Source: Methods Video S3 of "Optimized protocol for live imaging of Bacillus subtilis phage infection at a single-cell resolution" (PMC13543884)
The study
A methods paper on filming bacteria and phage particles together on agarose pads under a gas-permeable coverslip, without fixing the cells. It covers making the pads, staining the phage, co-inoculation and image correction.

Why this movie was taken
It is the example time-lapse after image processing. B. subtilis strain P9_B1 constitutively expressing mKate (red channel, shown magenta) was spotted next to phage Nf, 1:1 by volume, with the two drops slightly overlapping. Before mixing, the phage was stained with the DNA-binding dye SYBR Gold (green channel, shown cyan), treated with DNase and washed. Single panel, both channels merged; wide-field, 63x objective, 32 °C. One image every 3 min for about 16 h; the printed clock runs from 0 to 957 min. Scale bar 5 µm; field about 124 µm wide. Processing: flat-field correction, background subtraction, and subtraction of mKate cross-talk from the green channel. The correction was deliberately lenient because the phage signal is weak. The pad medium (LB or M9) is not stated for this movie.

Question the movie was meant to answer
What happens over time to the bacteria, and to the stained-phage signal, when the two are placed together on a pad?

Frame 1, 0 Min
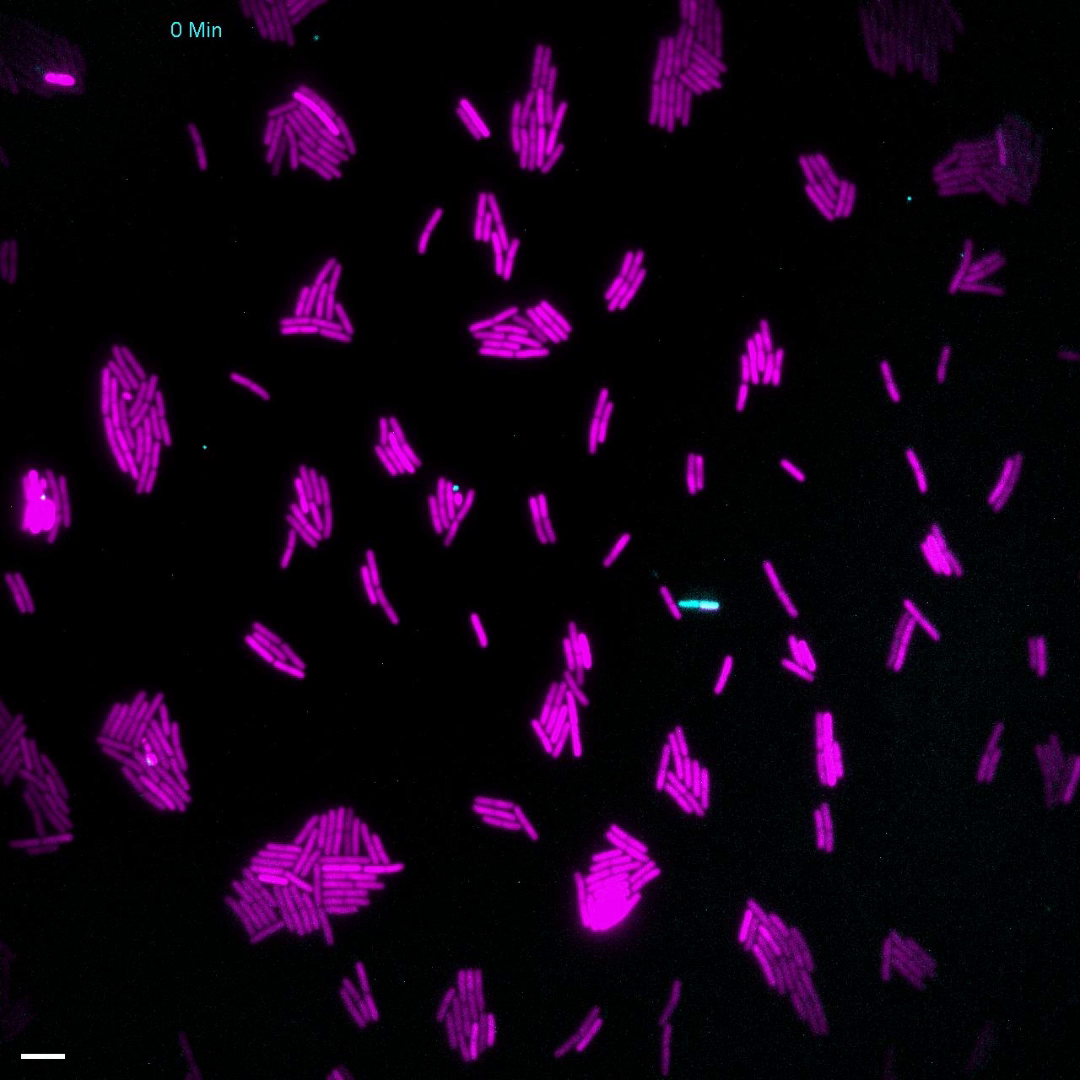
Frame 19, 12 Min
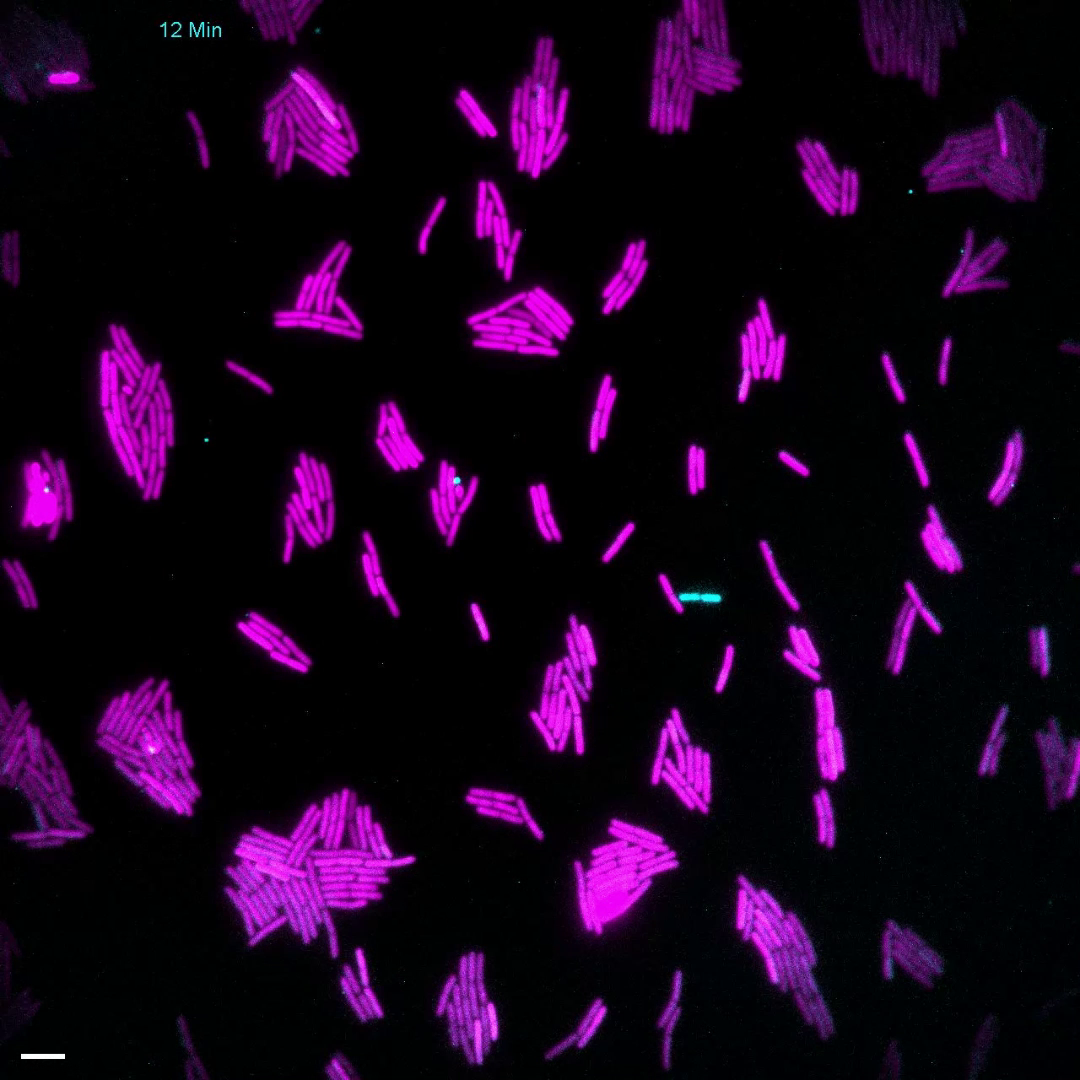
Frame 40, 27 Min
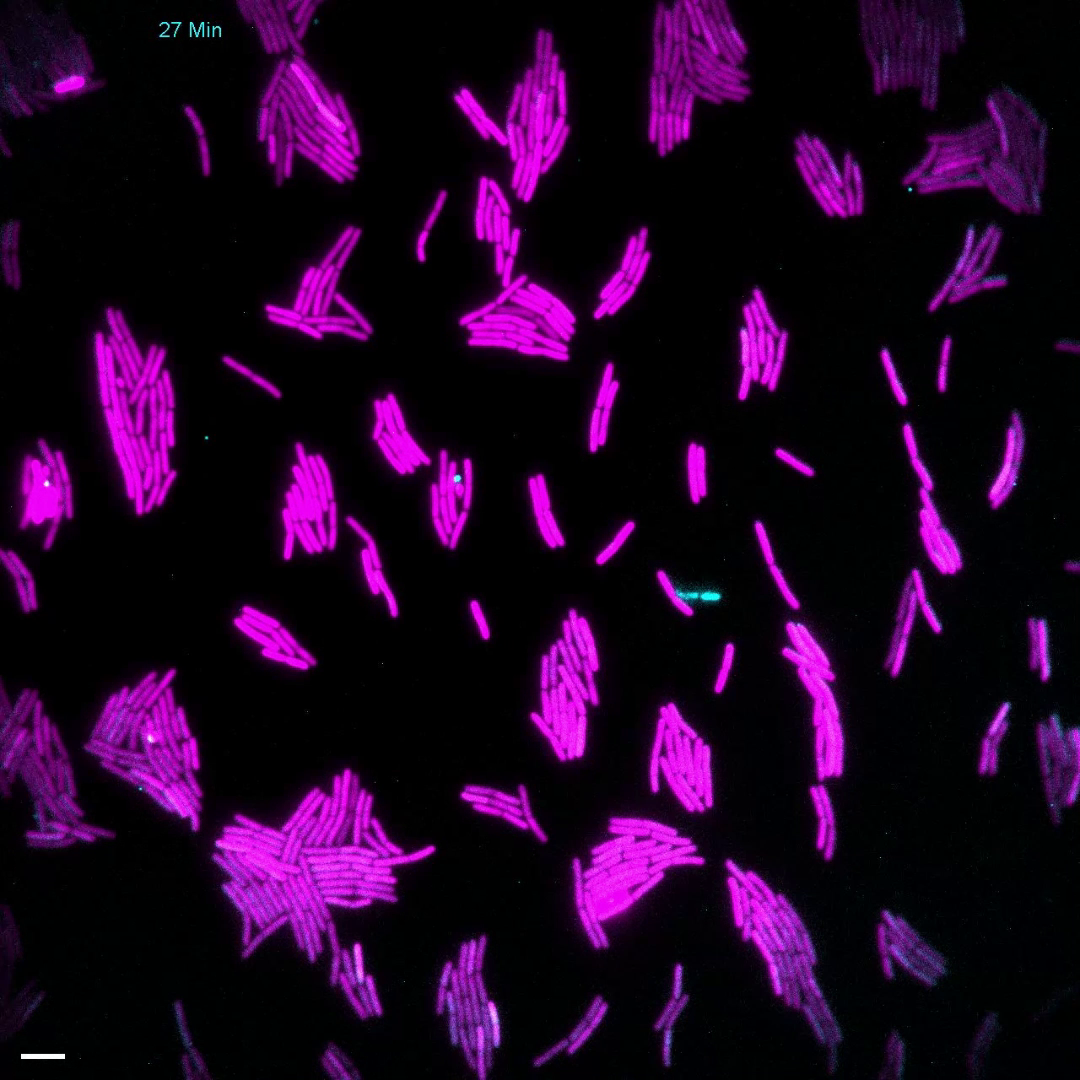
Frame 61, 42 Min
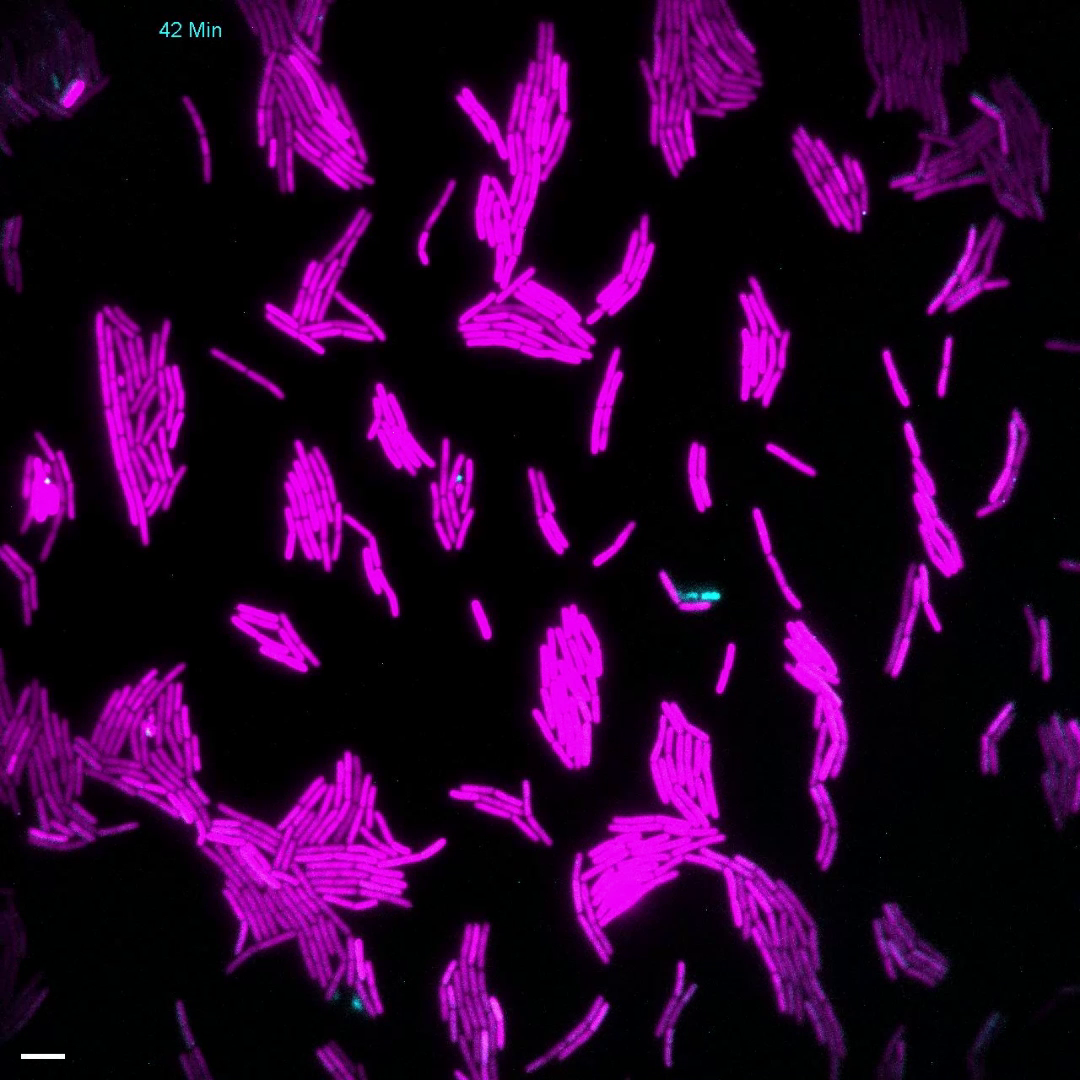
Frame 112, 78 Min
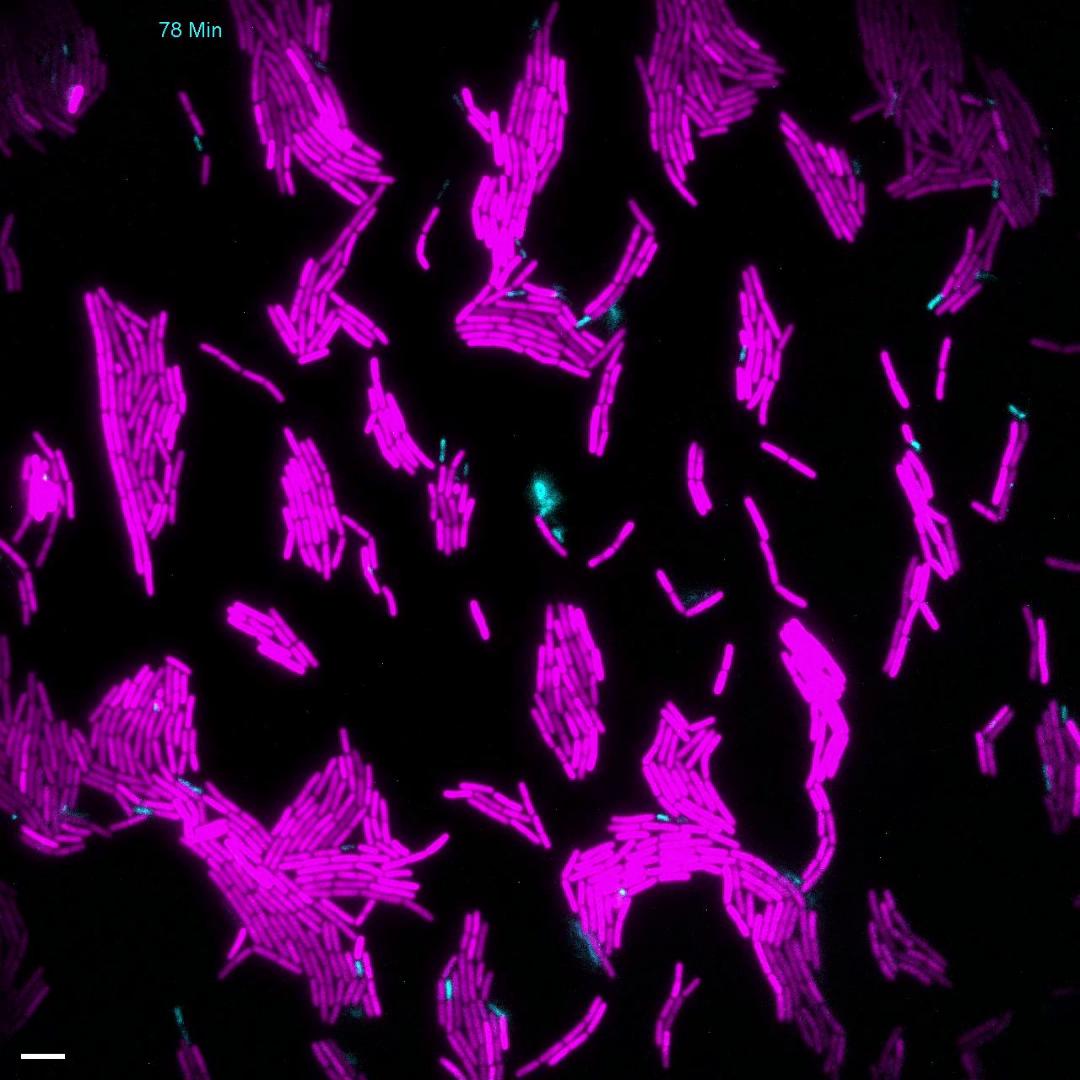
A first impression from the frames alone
Rods that stall at the start outlive growing neighbours and found slow-growing survivor lineages. The central rod barely lengthens while nearby microcolonies double. It remains when the neighbouring oval microcolony is lost, kinks by 300 min and becomes a chain and then a stack that lasts to 957 min. The isolated left-hand group follows a similar course. Established: productive phage replication generally needs an active host, and Nf-type phages need wall teichoic acid to bind. Inference: a delayed-growth state, altered receptor, or abortive or paused infection could spare these cells. The sequence stall, survive, then regrow is unusual because the cells stay exposed to the same surroundings throughout.

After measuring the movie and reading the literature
One early-stalled bacterium outlives phage; no pattern shown
One bacterium that stopped growing early outlived a virus attack and slowly founded a small colony, but four of the five surviving lineages traced came from cells that had been growing well, and another early staller burst.

The tests this claim needs most (replicates, a phage-free time-lapse, a receptor or phage-genome label, rechallenge) cannot be run from this material; the other two movies hold no infected cells. The one that can be run, early growth against fate within the field, does not support it.

For the central rod the description holds. It lengthened from 4.4 to 5.2 µm in 27 min, stayed at 5.3 µm to about 80 min, then sped up to 6.7 µm at 180 and 10.8 µm at 300, becoming a chain and a stack still present at 957 min. It grew least of 11 isolated rods or short chains.

Stalling itself is common. Red-covered area peaks near 69 min, and all nine rods first measured slowed to 1.17-fold or less between 42 and 78 min. Of the 11, three founded lasting lineages, with early growth of 1.20, 1.80 and 1.86-fold; eight were lost, at 1.35 to 2.06-fold (p=0.50). Two stopped by about 20 min: the central rod lived, and its near match at (674,723) lysed.

Tracing back, one of five founders was an early staller. The left chain, given as a second example, comes from a group that doubled in area in 42 min and lysed down to a single cell, which then divided. Those at (602,670) and (588,779), and the chain near (690,800), also grew before most of their kin were lost.

Evidence on the other side is real but thin: the central rod is the slowest of all, and another slower-than-average rod, (548,616), kept one half until about 265 min. Three survivors cannot exclude a modest effect.

The best reading is that scattered cells outlast a period of lysis whatever their early growth, and regrow slowly. Why is not seen. That the common halt is infection is also inferred; the paper warns that laser exposure can stop growth.

The paper describes growth, death and lysis, and I found no text on survivors; Figs S1-S3 show the field to 267 min. Main Figs 3 and 4 were not available. The nearest paper opened, PMC8509860, already shows single E. coli surviving T4 among lysed relatives, some non-growing and some dividing, without genetic resistance. What is left is one rod with an early stall and recovery in B. subtilis with Nf: an ordinary survivor until many rods and phage-free pads say otherwise.

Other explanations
(Rivals can overlap, so they need not sum to 1.) (1) A slow state before infection protected this one rod: about 15-20%. For: slowest of 11, no flash, smooth acceleration after about 84 min. Against: (674,723) had the same early curve and lysed; no infection or receptor readout. (2) The rod was infected, and infection failed or paused: about 10-15%. For: its plateau overlaps the field-wide halt. Against: it slowed by 13-19 min, before most; no phage-genome label. (3) Laser stress, or a change in medium or oxygen, contributed to the halt and slow regrowth: about 25%. For: the paper's Problem 5 warns of growth failure under the laser, and there is no phage-free time-lapse. Against: halted cells then lyse with DNA-dye staining. (4) Segmentation or display artefact for the central stall: under 5%; the flat length and later growth are visible by eye.

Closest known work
Nearest opened: PMC8509860. Single E. coli under T4: some lyse late with or without divisions, some survive non-growing, some divide and survive while clones lyse, without genetic resistance, linked to low receptor expression. Same: survivors among lysed kin with mixed growth. Differs: species, phage, mother machine, receptor reporter. Left as new: only that such survivors, and slow regrowth, are visible for B. subtilis with Nf on a pad, without mechanism. PMC9547521 (opened): review of physiological refuges; slow growth lowers burst and lengthens latency; cites Tzipilevich 2022 for alanylated receptors (primary not found; a lead only). PMC8844932 (opened): B. subtilis DynA delays phi29 host lysis, protecting the population, not single cells. PMC13561409 (opened): commentary on premature sporulation around SPO1 infection. PMC10761892 (not opened, abstract): phages hibernating in dormant bacteria. PMC12409350 (not opened, abstract): phage-provoked growth delay despite CRISPR.

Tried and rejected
Early growth as predictor of fate: no difference found, 3 vs 8 rods, nor with lysis time; both underpowered. Regrowth by red area in fixed boxes: the 'left' box missed the lineage and 'rightB' lost it to drift or threshold, so unused. Merged tracks, including (470,916) and (125,1018), and duplicate seed (606,708) dropped; readings after an object vanished ignored. Areas and widths of the central rod not used for growth, being inflated by display brightening. Early growth is length from display-scaled images, so small differences are uncertain. Repeated video frames (about 4.3 per time point) allowed for. I first counted 9 rods, which left out two growing founders; the 11-rod comparison replaces it.

